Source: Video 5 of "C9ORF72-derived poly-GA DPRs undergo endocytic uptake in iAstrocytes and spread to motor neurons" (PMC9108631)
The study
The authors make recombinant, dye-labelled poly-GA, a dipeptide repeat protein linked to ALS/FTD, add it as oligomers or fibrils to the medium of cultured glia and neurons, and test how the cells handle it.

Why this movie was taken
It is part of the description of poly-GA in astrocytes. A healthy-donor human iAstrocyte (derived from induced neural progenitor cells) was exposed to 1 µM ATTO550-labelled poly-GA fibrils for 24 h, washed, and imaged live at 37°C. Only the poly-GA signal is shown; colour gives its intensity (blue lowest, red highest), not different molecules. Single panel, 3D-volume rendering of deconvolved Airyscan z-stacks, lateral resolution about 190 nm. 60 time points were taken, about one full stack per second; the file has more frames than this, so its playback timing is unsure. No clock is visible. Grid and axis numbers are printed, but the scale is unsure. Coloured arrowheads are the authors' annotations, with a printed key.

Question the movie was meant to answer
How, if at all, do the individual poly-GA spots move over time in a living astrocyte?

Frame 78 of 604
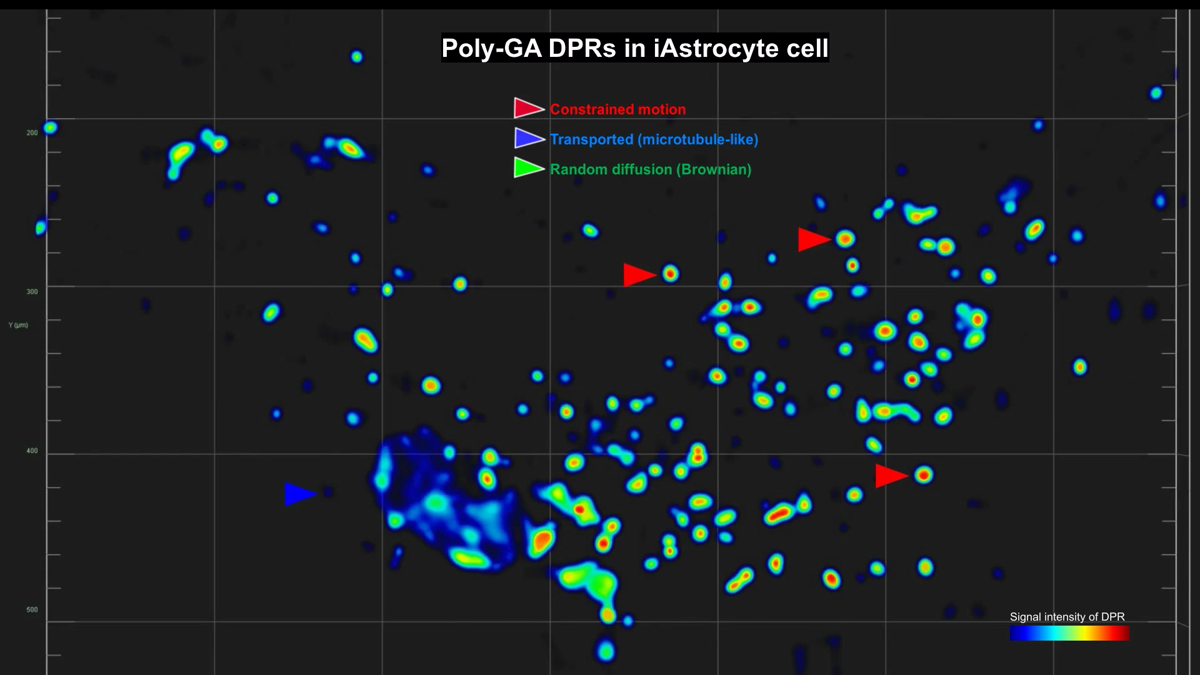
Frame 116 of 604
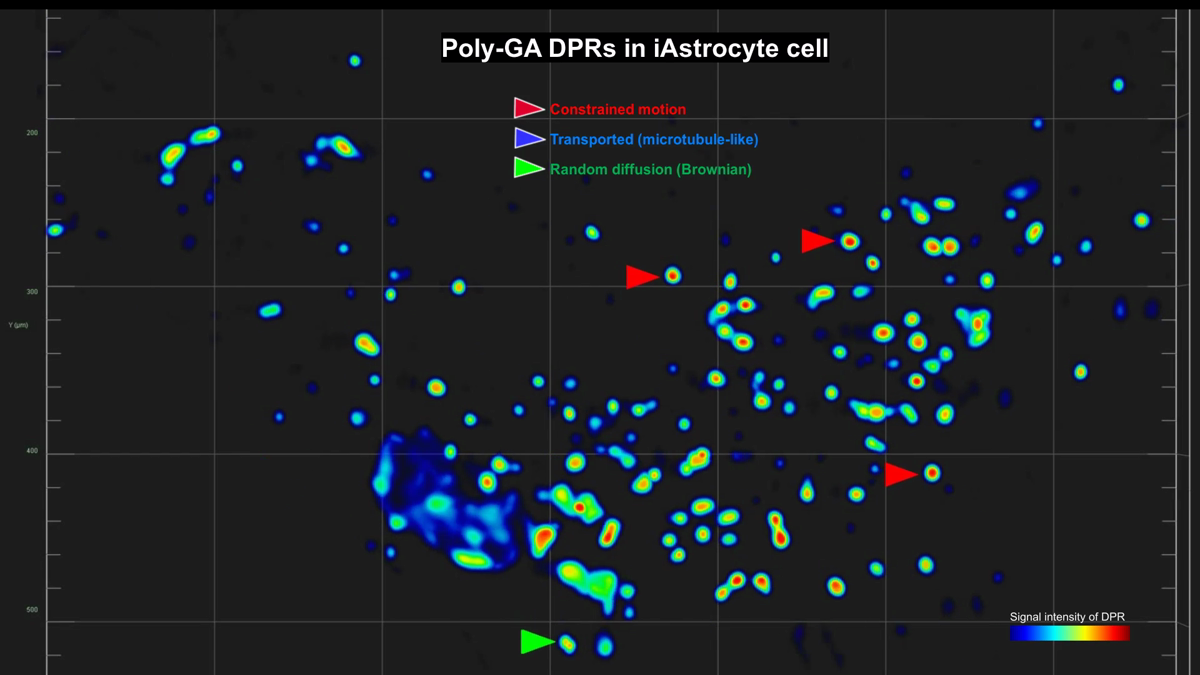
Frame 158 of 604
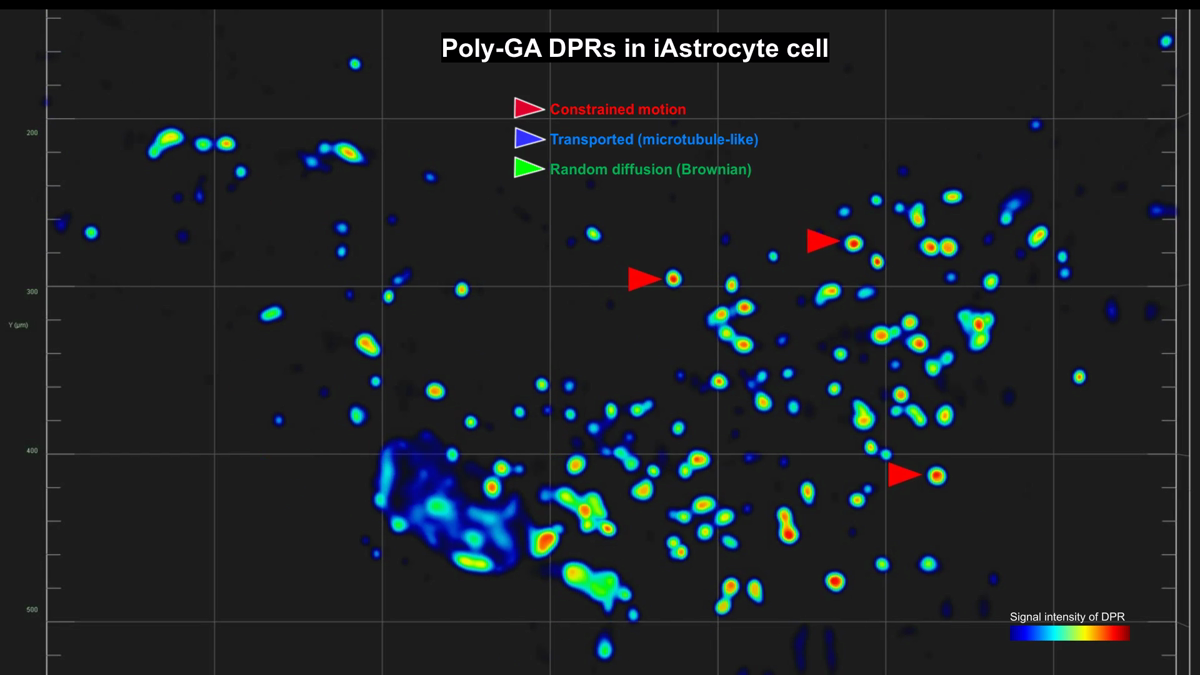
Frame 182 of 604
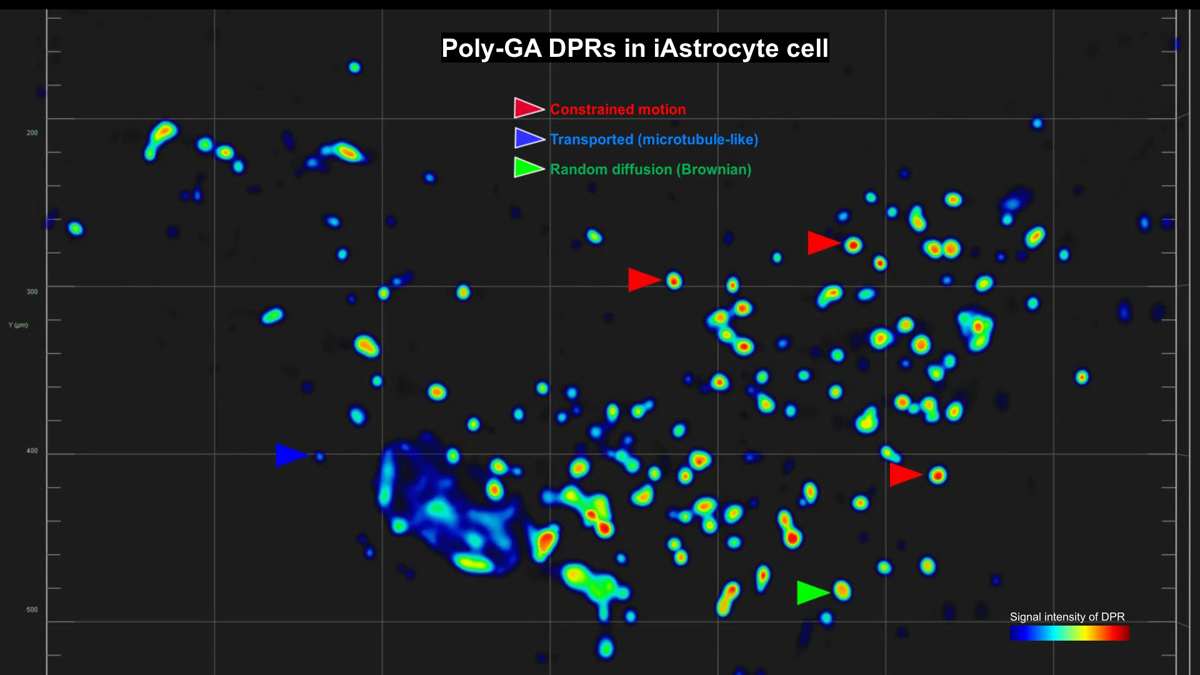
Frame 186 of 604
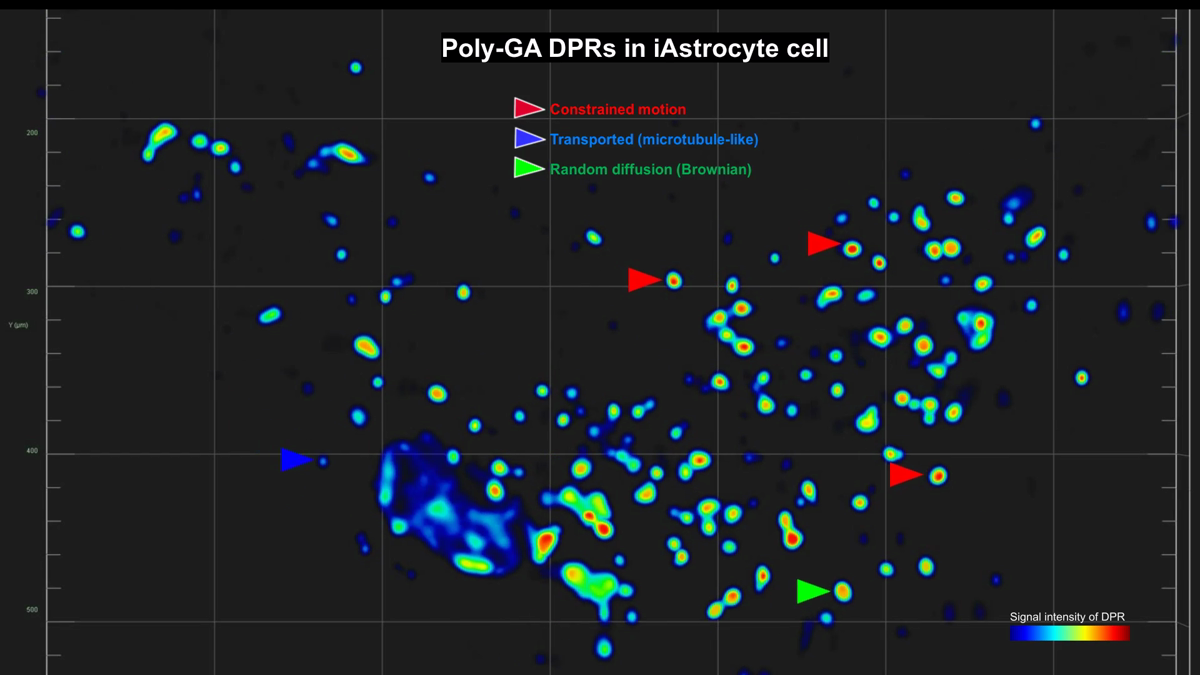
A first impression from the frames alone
A two-lobed poly-GA packet makes nearly a half-turn one way, then swings most of the way back. Seen: the long axis is near vertical until about frame 61, passes through horizontal near 86, and is steep with the opposite tilt by 112 and near vertical by about 172. From 186 to 223 it swings back through level (211) to the opposite tilt. The centre moves little compared with this turning. My notes described the parts separately; together they form one large turn and a return. Inference: ordered stacks about one second apart that turn one way for many updates and then reverse look more like a flexible swivel, two tethered vesicles, or motors pulling one end than fast random tumbling. The lobes part near 186-211, which argues against one rigid fibril aggregate. Similar lobes could be confused between stacks.

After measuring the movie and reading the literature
One poly-GA pair swings, alternating leaders
In one living astrocyte, one closely paired couple of poly-GA packets swung nearly half a turn, paused about 14 seconds, swung most of the way back, and shifted along as each packet passed the other once; what pulled or joined them was not imaged.

What cannot be tested comes first. The movie shows poly-GA alone, projected, so membrane, microtubules and depth are missing. Motors and tethers stay inference.

The observation holds for one pair in one cell. The movie has 60 real stacks, then repeats. Fits to both lobes keep the larger one brighter in every stack, and a fit-free axis agrees in 60 of 60. The pair stood near vertical, turned 155 degrees in ten steps of one sign, held for about 14 s, swung back 134 degrees, then turned about 60 degrees the other way and settled. Of 13 usable doublet fits, two are this pair; the other 11, not checked by eye, turned at most 81 degrees in ten stacks.

The first reading needs correcting. The centre does not stay still: it moves 29 and 32 pixels, while neighbours drift about 3. In the first turn the large lobe moves 44 pixels past a slower small one, which moves 14. In the second the small lobe moves 53 while the large one moves 12. That is one exchange of leader, seen once. The spacing grows from about 15 to 25 pixels across the movie, not only at 186-211.

Are the lobes linked? In quiet phases they step together, at 0.71 and 0.88, even after a gap appears, while five nearby spots do not follow them. But coupling falls to about 0.3 during the turns, and the whole-movie value near 0.5 is matched by 3 of 25 close pairs. Linkage or contact is therefore likely, not shown.

Is the turning more than free tumbling? Matched free rotation rarely gives 155 degrees in ten stacks (p = 0.0002) or such persistence. The total range is unremarkable (p = 0.07) and a ten-step run is borderline (p = 0.05). The pair was picked because it looked unusual. Quiet and turning phases differ 3.5-fold in step size, and the spacing changes, which together disfavour a rigid tumbling aggregate. Active pulling and passive pushing by surroundings cannot be separated; each swing includes a close approach to another spot.

The paper treats packets as points and, in the passages and figures I read, reports no rotation. Fig 5C contains a still two-lobed lysosomal object in an axon, without motion. Rotation of moving cargo is known from snowman sensors and nanorods. Only this instance is new. Videos 6 and 7 cannot test repetition.

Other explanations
1. Passive swinging of a touching pair, driven by active cytoplasm or neighbours. For: a neighbour lies within about 21 px of A in turn 1, and another 22-23 px from B at 225-231 just before it swings back. Against: near neighbours drift only about 3 px and are not correlated with the pair. About 30%; not separable from motors here.
2. One deformable compartment, or one dividing. For: neck at first, gap later; spacing grows. Against: two maxima already fitted at frame 3; no membrane label. About 12%.
3. Free rotational diffusion of a rigid aggregate. For: total range alone is not excluded (p = 0.07). Against: quiet and active phases differ 3.5-fold, steps persist, spacing changes. About 4%.
4. Two unrelated packets at different depths. For: coupling is weak in the turns; depth unseen. Against: strong quiet-phase coupling and bounded spacing. About 3%.
5. Artefact: drift at most 2 px, identity kept in 60 of 60 stacks, fit-free axis agrees. Under 1%.

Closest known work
NEAREST OPENED: PMC9512794 (passages). Snowman two-particle sensors in phagosomes give rotation and translation together. Same: two-lobed reporter of cargo rotation during transport. Differs: rigid beads in macrophages.
PMC5638882 (passages). Nanorod cargo makes a big turn in a pause, read as track switching. Same: turn and pause of endocytic cargo. Differs: a single rigid rod, faster.
LEFT AS NEW: only the instance, one natural poly-GA pair with two opposite swings, alternating leaders and lengthening spacing.
Abstracts only: PMC9767927 (kinesin nanorods rotate in vitro), PMC6890474 (RNA granules tethered to lysosomes). Gao 2018 'Rock-and-Roll of endosomes' seen only as a citation, not opened; it may be closer.

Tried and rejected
First fit seeded in the wrong place. Automatic pair list contaminated by arrowheads and legend, repeated without them. Early fits at 211-241 misplaced lobe B and were reseeded. One script returned nothing. Whole-movie step correlation rejected as distinctive evidence after the neighbour control. Total angular range rejected as evidence against free rotation (p = 0.07). Distances stay in pixels because the printed scale is unreliable; no viscosity-based rate was computed.

